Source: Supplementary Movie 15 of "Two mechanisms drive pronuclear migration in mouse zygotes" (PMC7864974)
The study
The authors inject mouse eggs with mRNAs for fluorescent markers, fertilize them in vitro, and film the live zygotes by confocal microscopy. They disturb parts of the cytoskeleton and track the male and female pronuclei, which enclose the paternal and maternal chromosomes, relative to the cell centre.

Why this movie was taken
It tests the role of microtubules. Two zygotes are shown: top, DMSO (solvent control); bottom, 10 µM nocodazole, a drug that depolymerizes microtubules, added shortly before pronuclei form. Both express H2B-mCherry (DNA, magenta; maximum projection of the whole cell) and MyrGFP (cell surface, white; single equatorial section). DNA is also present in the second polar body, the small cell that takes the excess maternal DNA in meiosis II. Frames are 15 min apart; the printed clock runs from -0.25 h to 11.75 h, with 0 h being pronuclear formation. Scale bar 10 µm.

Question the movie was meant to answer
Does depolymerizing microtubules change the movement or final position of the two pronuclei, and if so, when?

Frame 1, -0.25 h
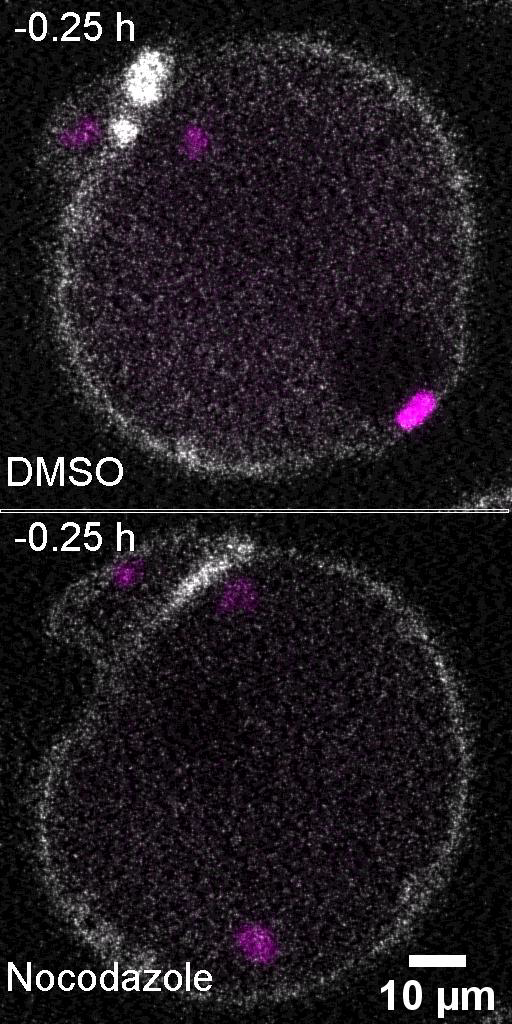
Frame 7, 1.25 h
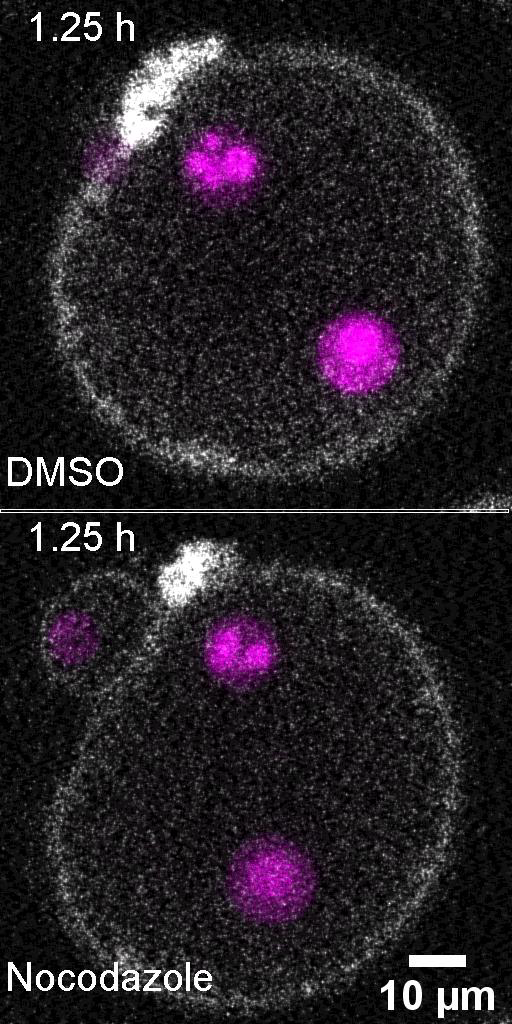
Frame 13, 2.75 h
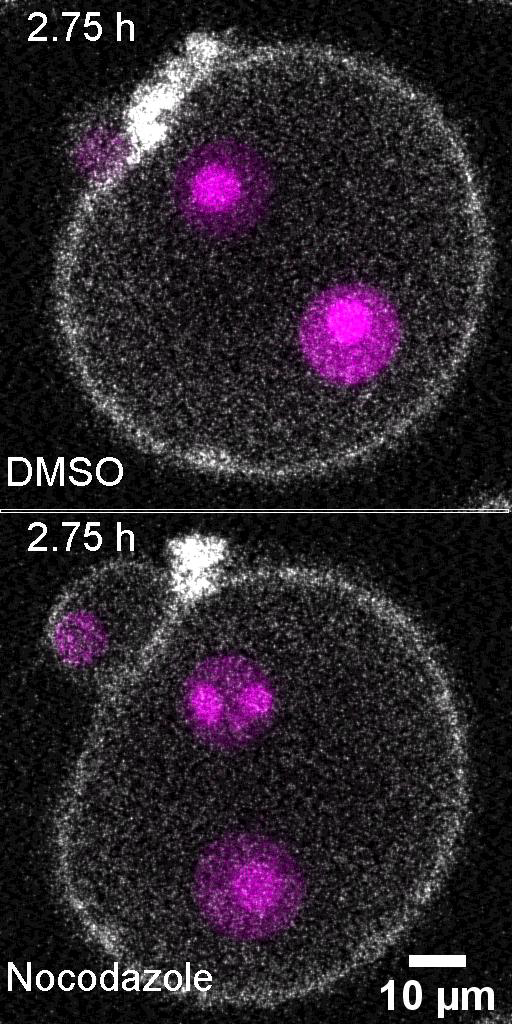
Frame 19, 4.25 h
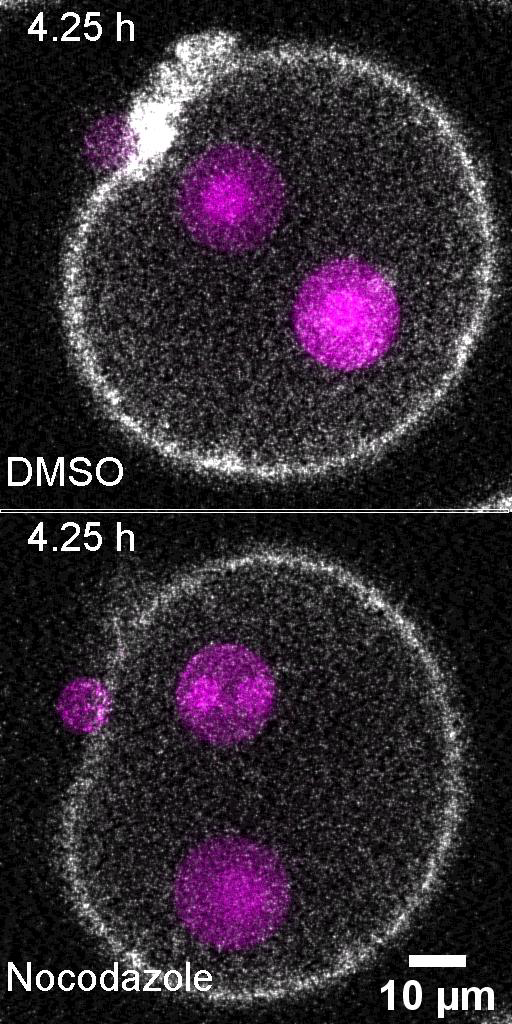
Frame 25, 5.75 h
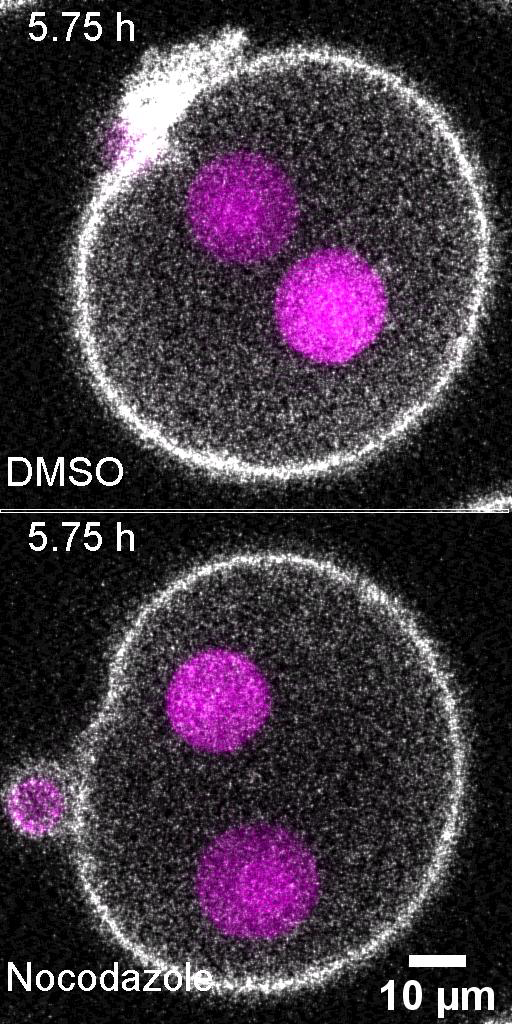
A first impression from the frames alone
A dark, roughly round cytoplasmic zone sits beside the sperm chromatin, and the paternal pronucleus moves into that place. Seen: from -0.25 to 0.25 h the equatorial section has a patch about 15 µm wide (my estimate) with less background signal than the surrounding cytoplasm, just inward of the cortical paternal chromatin. By 0.75 h the pronucleus lies at about that position and the patch can no longer be told apart. The chromatin is still at the cortex when the patch is present, so the patch is not the pronucleus excluding MyrGFP. Inference: it could be a vacuole, an organelle-poor domain made by the fertilization cone or by chromatin signalling, or a region of different viscosity that makes the fast inward step easier. It could also be shading from something above the plane. The notes do not mention it.

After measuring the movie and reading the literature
Dark blob beside sperm DNA: probable oil droplet
In one fertilized mouse egg, a sharp, round dark spot about 18 µm wide lies just inside the sperm DNA and the paternal nucleus then takes its place; it is most likely an oil droplet like the one the authors filmed in the same position in another egg, not a new zone of cytoplasm.

Two tests that would settle this, brightfield and a full stack of this zygote, cannot be run from the movie. What follows is one zygote plus comparisons.

In the control zygote, a round dark area lies just inside the sperm DNA before the paternal pronucleus leaves the cell edge. It is real. In the membrane-marker channel it is 18-19 µm across with a sharp border in three of three early frames. Its signal equals that outside the cell, while thirteen other places at the same distance from the cell centre are at least twice as bright. The DNA is then only 7-9 µm wide and off-centre, so this is not the pronucleus shutting out the marker. By 0.75 h the pronucleus sits within 1-2 µm of the earlier dark area, but only in projection; depth is untested.

The best explanation is an oil droplet, about 85%. Eggs were injected through mercury-filled needles, and the paper follows droplets of 9-24 µm in zygotes, reporting that only those close to the forming male pronucleus move quickly inward at this time. Supplementary Movie 4 shows it in brightfield: a droplet about 14-16 µm wide lies directly under the cone and sperm DNA, moves about 11 µm inward in 15 minutes, and the pronucleus follows and comes to lie partly over it. Size, shape, place and order of events agree. That this void is oil remains an inference.

Some evidence runs the other way. In Movie 4 the droplet stays visible beside the pronucleus; here it cannot be separated after 0.5-0.75 h, so it must have left the section. A vacuole is not excluded (about 8%).

A zone made by sperm or cone should recur. It was seen at the sperm in none of five zygotes in Movies 1-3, and the nocodazole zygote's brief patch lies about 40 µm away. A single section can miss a droplet, so these absences are moderate evidence. The single sections in Fig. 4c also lack such a zone. In five of these six zygotes the male pronucleus left the edge by 0.5 h without a visible patch; the exception carries a mutant Rab11a that slows this step. The void is therefore not needed for the move. Whether it helps or hinders is untested. The projected DNA-marker signal is not uniquely low there, which weakly opposes a full-depth shadow.

The source paper does not mention the patch in Movie 15 or Fig. 7b, but reports and films the same phenomenon; Supplementary Figs. 3 and 5 were unavailable. The nearest other paper centres injected droplets in oocytes. What is left is a small caution: a droplet can lie in the path of a pronucleus in a displayed control cell.

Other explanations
Vacuole (about 8%). For: same round, marker-free look. Against: a membrane-bound vacuole might show a MyrGFP rim and none is seen, though the image is noisy; oil is documented in this preparation. Not excluded.
Organelle-poor domain made by the cone or sperm chromatin (about 4%). For: position. Against: green at outside-cell background with a sharp edge; not seen at the sperm site in 0 of 5 zygotes of Movies 1-3 or in the nocodazole zygote, nor in the single z-sections of Fig. 4c (1 cell shown).
Shadow from something out of plane (about 2%). Against: sharp edge and background-level darkness; projected red not uniquely low, a weak test because it is a maximum projection.
Low-viscosity path easing migration (about 1%). Untested. The male pronucleus also left the cortex by 0.5 h in 5 of 6 zygotes without a visible patch at the sperm (Movie 1, Movie 2 both, Movie 3 control, nocodazole here). The sixth, Rab11a-S25N, was slower, as its treatment predicts.
Nuclear exclusion of MyrGFP: rejected for frames 1-3 (DNA 7-9 µm, off-centre); explains part of frames 4-7.
Bleaching or compression: rejected; bounded, three frames, moves.

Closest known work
PMC7864974 (source, opened): the nearest known result. Same preparation, size range, position and timing of a droplet moving with the male pronucleus. Left over: only that one zygote displayed for Movie 15 / Fig. 7b probably holds such a droplet, unlabelled.
PMC7054987 (opened at passages): oil droplets injected on purpose stay round and are centred in mouse oocytes; differs in cell stage (unfertilized), dense fluorinated oil and slower movement.
Searches for an organelle-poor zone under the cone or droplets in zygotes gave nothing closer; those hits were seen only as titles and openings.

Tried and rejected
Disc fit diverged at frame 4 and is unreliable at frames 6-7, where pronuclear exclusion and the dim cell centre interfere; no droplet track after 0.25 h is claimed. The dark area near (222,190) in frames 8-12 overlaps the female pronucleus by about 40-90%, so it was not taken as the droplet returning, though this is not proven. The general detector also picks up irregular noise patches and the dim cell centre, so its output is not a droplet count. The Movie 2 DMSO patch (9 µm, 0.25 h only) lies about 25 µm from the sperm DNA; the later dark area there is the pronucleus. The Movie 3 control patch (7-9 µm) persists to 1.5 h at least, not at the sperm site. A twofold red dip in an inside/ring comparison shrank once matched for radius. The circle fit in Movie 4 failed at frames 5 and 12-21; only frames 1-4 and 6-7 are used. My first draft said all comparison pronuclei made the fast step; the Rab11a-S25N zygote did not, and this is corrected.

